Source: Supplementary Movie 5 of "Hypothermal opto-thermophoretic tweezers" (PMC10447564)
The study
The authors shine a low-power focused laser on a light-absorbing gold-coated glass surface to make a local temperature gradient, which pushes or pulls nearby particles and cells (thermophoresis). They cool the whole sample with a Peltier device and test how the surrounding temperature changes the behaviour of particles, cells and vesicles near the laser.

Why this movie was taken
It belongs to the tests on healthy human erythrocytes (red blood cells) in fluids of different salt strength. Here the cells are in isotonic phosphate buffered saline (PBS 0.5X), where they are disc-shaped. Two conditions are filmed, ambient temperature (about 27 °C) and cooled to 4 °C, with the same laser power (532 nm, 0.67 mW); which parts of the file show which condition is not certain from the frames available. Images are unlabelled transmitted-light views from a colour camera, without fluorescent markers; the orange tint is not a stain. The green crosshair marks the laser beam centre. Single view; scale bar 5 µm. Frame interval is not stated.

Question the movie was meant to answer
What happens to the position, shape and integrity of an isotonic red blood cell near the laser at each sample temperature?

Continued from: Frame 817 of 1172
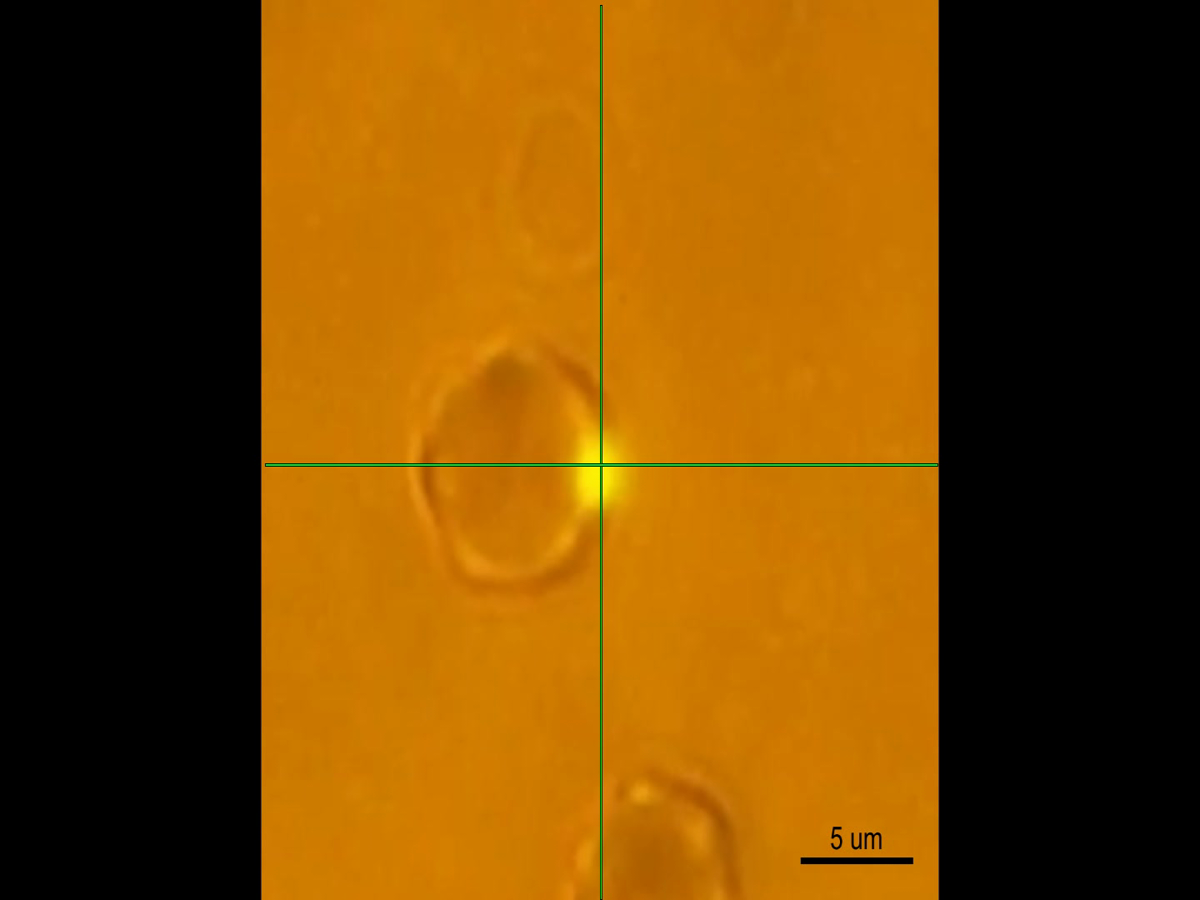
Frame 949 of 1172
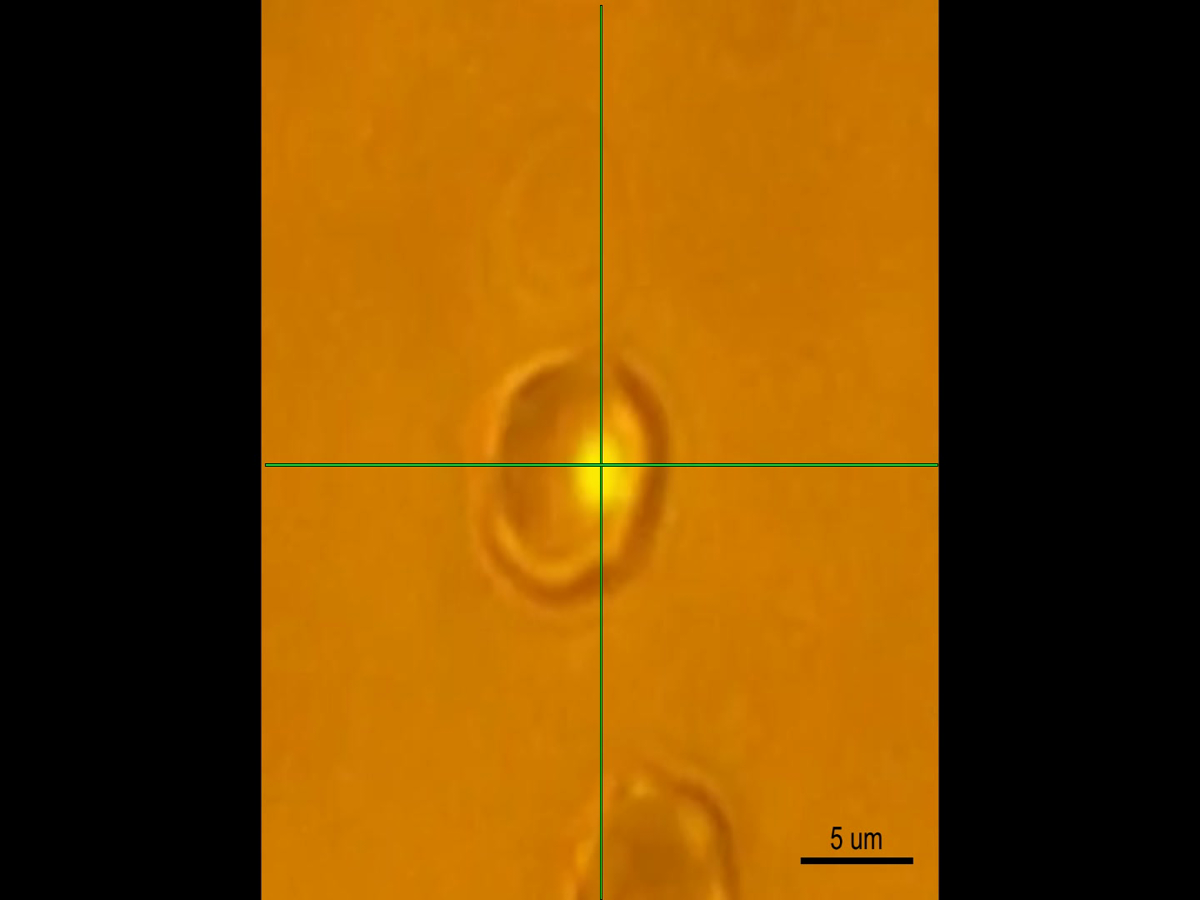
The cold red cell keeps migrating past first contact until the heated spot lies well inside its outline, and it still has not lysed. Its centre moves almost 3 µm closer in a steady creep, while the neighbour stays put, so lasting adhesion or trapping of the rim is unlikely. A thermophoretic pull that centres the cell on the warmest point fits better, though optical force may now contribute. The out-of-focus body also drifts slightly toward the beam, by roughly 1 µm, so gentle inflow may help carry the cell, or that body may feel the same pull.

The dark patch at one end broadens along the rear side, and the rim thickens, most clearly ahead of the beam. The disc is probably tilting or bending, redistributing its thickness and haemoglobin path; a focus change could add to this. Near the beam the interior looks brighter, but glare could explain that. With dark contents and a traceable rim retained, the spectrin-supported membrane apparently survives the direct exposure during which the first cell became a ghost, consistent with cooling lowering peak temperature.

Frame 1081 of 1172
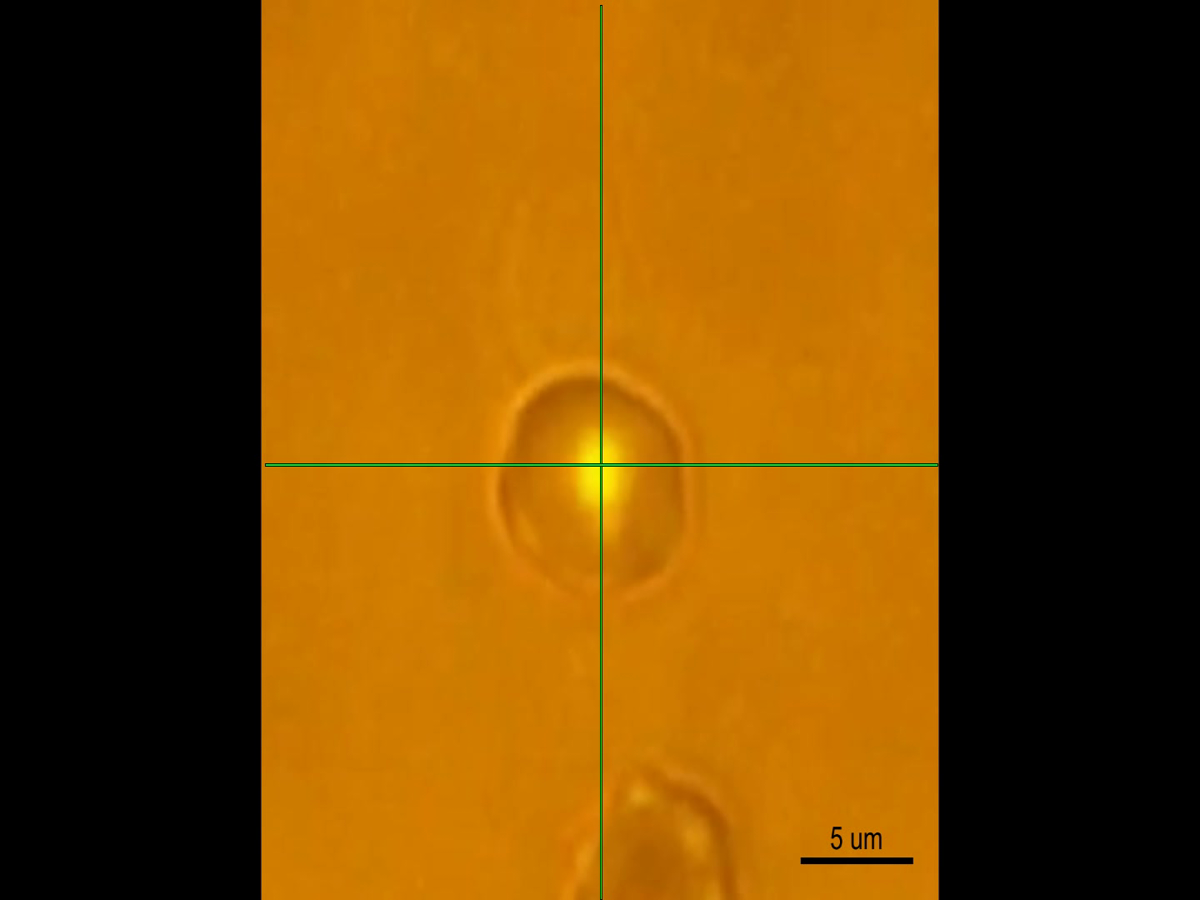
The cold red cell settles over the heated spot and is held there without lysing. Its sideways approach ends early in the interval. After that its centre only wanders within about 1 µm of the beam, first toward the out-of-focus body and then back past the beam, while the neighbour stays still. A restoring pull toward the warmest point explains this better than drift through it, though optical force probably helps hold a cell in the beam. The out-of-focus body itself drifts a further 1.5–2 µm toward the beam and ends close to the held cell, so warmth or a weak inflow may be gathering it too.

As the cell centres, its appearance changes quickly: between about frames 991 and 1009 the thick rim thins, the interior pales to roughly half its former contrast, and an inner contour appears off-centre. The darkness then returns by about frame 1037. Because lost haemoglobin could not come back, this was not lysis; the disc or bowl probably turned over, or moved through focus. It ends with a smoother rim and a slightly flattened outline, about 8 by 7 µm after allowing for picture stretching, so the shape probably relaxed or levelled in the trap. The dark interior and traceable rim show that haemoglobin is largely retained, although glare could hide a small leak.

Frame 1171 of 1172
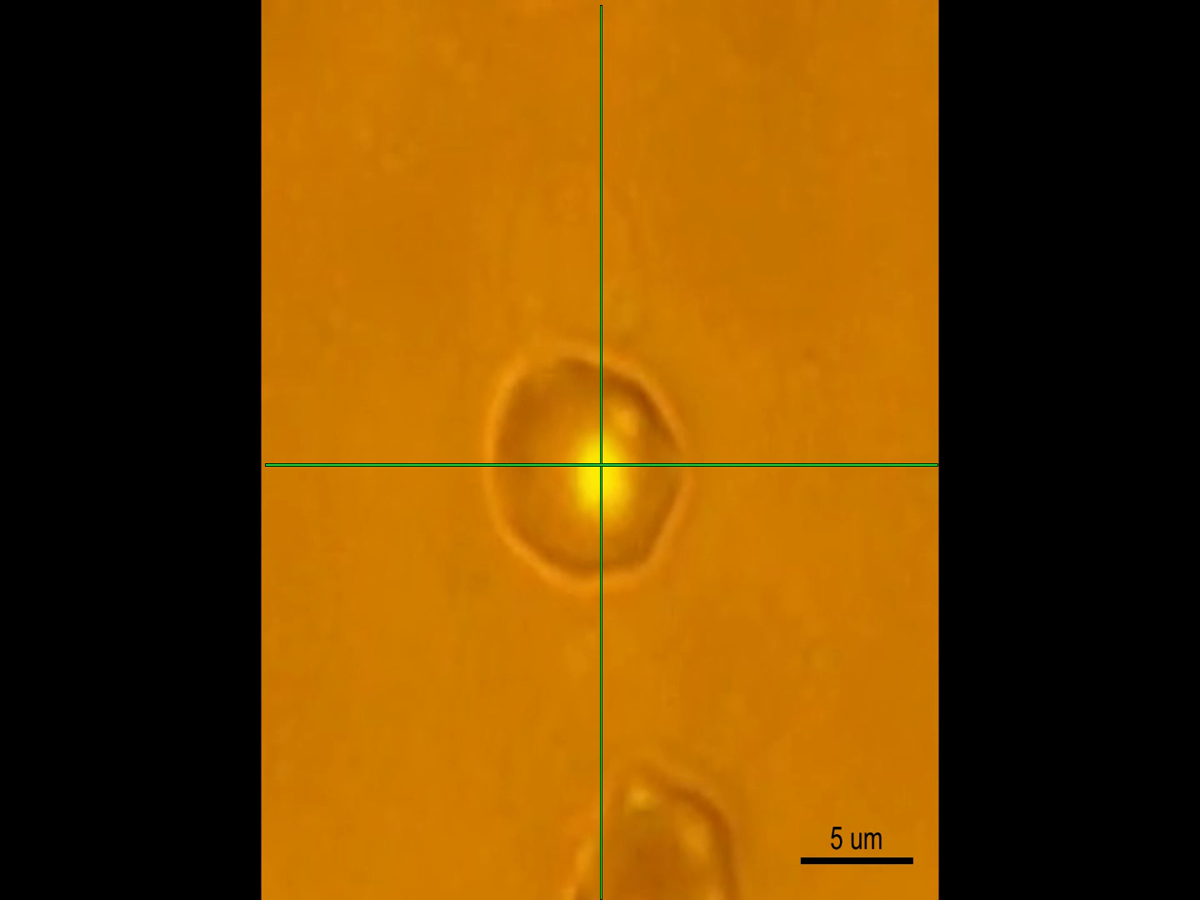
The cold red cell stays held over the heated spot to the end of the movie without lysing. Its centre shifts by less than about 0.5 µm and finishes within about 1 µm of the beam, while the neighbour stays put; this supports a restoring pull. Its size barely changes, so the earlier flattening has not continued.

The outline turns more angular, with a blunt corner at the end nearer the neighbour, and a small bright spot appears beside the beam and persists. The membrane has probably bent or dimpled there, focusing light; the neighbour shows similar spots without the beam, so this need not be damage, though a small vesicle or local lesion is possible. The rim weakens on one side, but the interior stays dark, arguing against major haemoglobin loss.

The first cell, at 27 °C, began to empty about 40 frames after its rim reached the beam centre and had lost its dark contents by about 65; this one lasts nearly 400. Cooling thus appears to preserve attraction while preventing rupture, but this is one cell per condition, with unknown frame intervals.

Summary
A red cell cannot crawl; here outside forces, probably mainly thermophoresis, draw it toward the laser-warmed spot, with fluid flow and optical pull as possible contributors. Its survival depends on the bilayer and spectrin skeleton withstanding heat from the gold and probably from its own haemoglobin.

In the first trial, labelled 27 °C, an intact disc about 8 µm across lies about 3 µm from the beam centre (frame 121). It moves in after the laser comes on and its rim reaches the spot by about frame 240, narrowing and darkening as it probably tilts or folds (253). Near frame 281 it rapidly loses haemoglobin; by 385 it is a pale, round ghost about 6.6 µm across around the beam, and by 430 no complete outline remains.

After a 4 °C title card (frame 433), another disc of similar size and darkness starts at a similar distance (553), approaches (685) and makes contact (by 817), also darkening. The beam lies well inside its outline by 949. It pales briefly and recovers near frame 1000, then stays held with a dark interior and traceable rim through 1171.

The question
The movie largely answers this for one cell at each temperature. Both cells move to the laser. At 27 °C the cell deforms, ruptures and fades (frames 253–430), starting to empty about 40 frames after contact. At 4 °C the cell bends, tilts or turns but shows no lysis for nearly 400 frames after contact. Cooling thus appears to preserve attraction and prevent rupture, probably by lowering peak temperature. Limits: one cell per condition, an unknown frame interval, a laser glow that looks brighter in the cold trial despite the same stated power, and glare that hides the contact site, so a small leak cannot be excluded. The authors' companion movies label cells in weaker or stronger buffer as repelled at 27 °C, at lower power, so attraction at ambient temperature may not be general.

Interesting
1. The ghost keeps drifting about 1 µm until it surrounds the beam after losing its haemoglobin (by frame 385). Attraction may therefore depend on the membrane surface rather than the contents. Confidence is moderate, since flow could contribute; in the cold trial an out-of-focus body also drifts about 3 µm toward the beam. Test: compare prepared ghosts, intact cells and sialidase-treated cells, with tracer beads to map flow.

2. Haemoglobin leaves in a fast step and then more slowly, without visible swelling or fragmentation (frames 271–305), and the ghost is rounder and smaller than the disc. This suggests leakage through pores or one hole, with the emptied membrane rounding up. Confidence is moderate for leakage, low for rounding and for the ghost's later fate. Test: label the membrane, add size-graded fluorescent dextrans and film faster.

3. The cold cell pales to about half its contrast and regains it (frames 991–1037) as it centres on the beam. Lost haemoglobin could not return, so this is probably reorientation or refocusing in the trap; the later angular outline and bright spot (1171) could be bending or early local damage. Confidence is moderate that it is not lysis, low for the mechanism. Test: use quantitative phase imaging, then switch the laser off to check recovery.

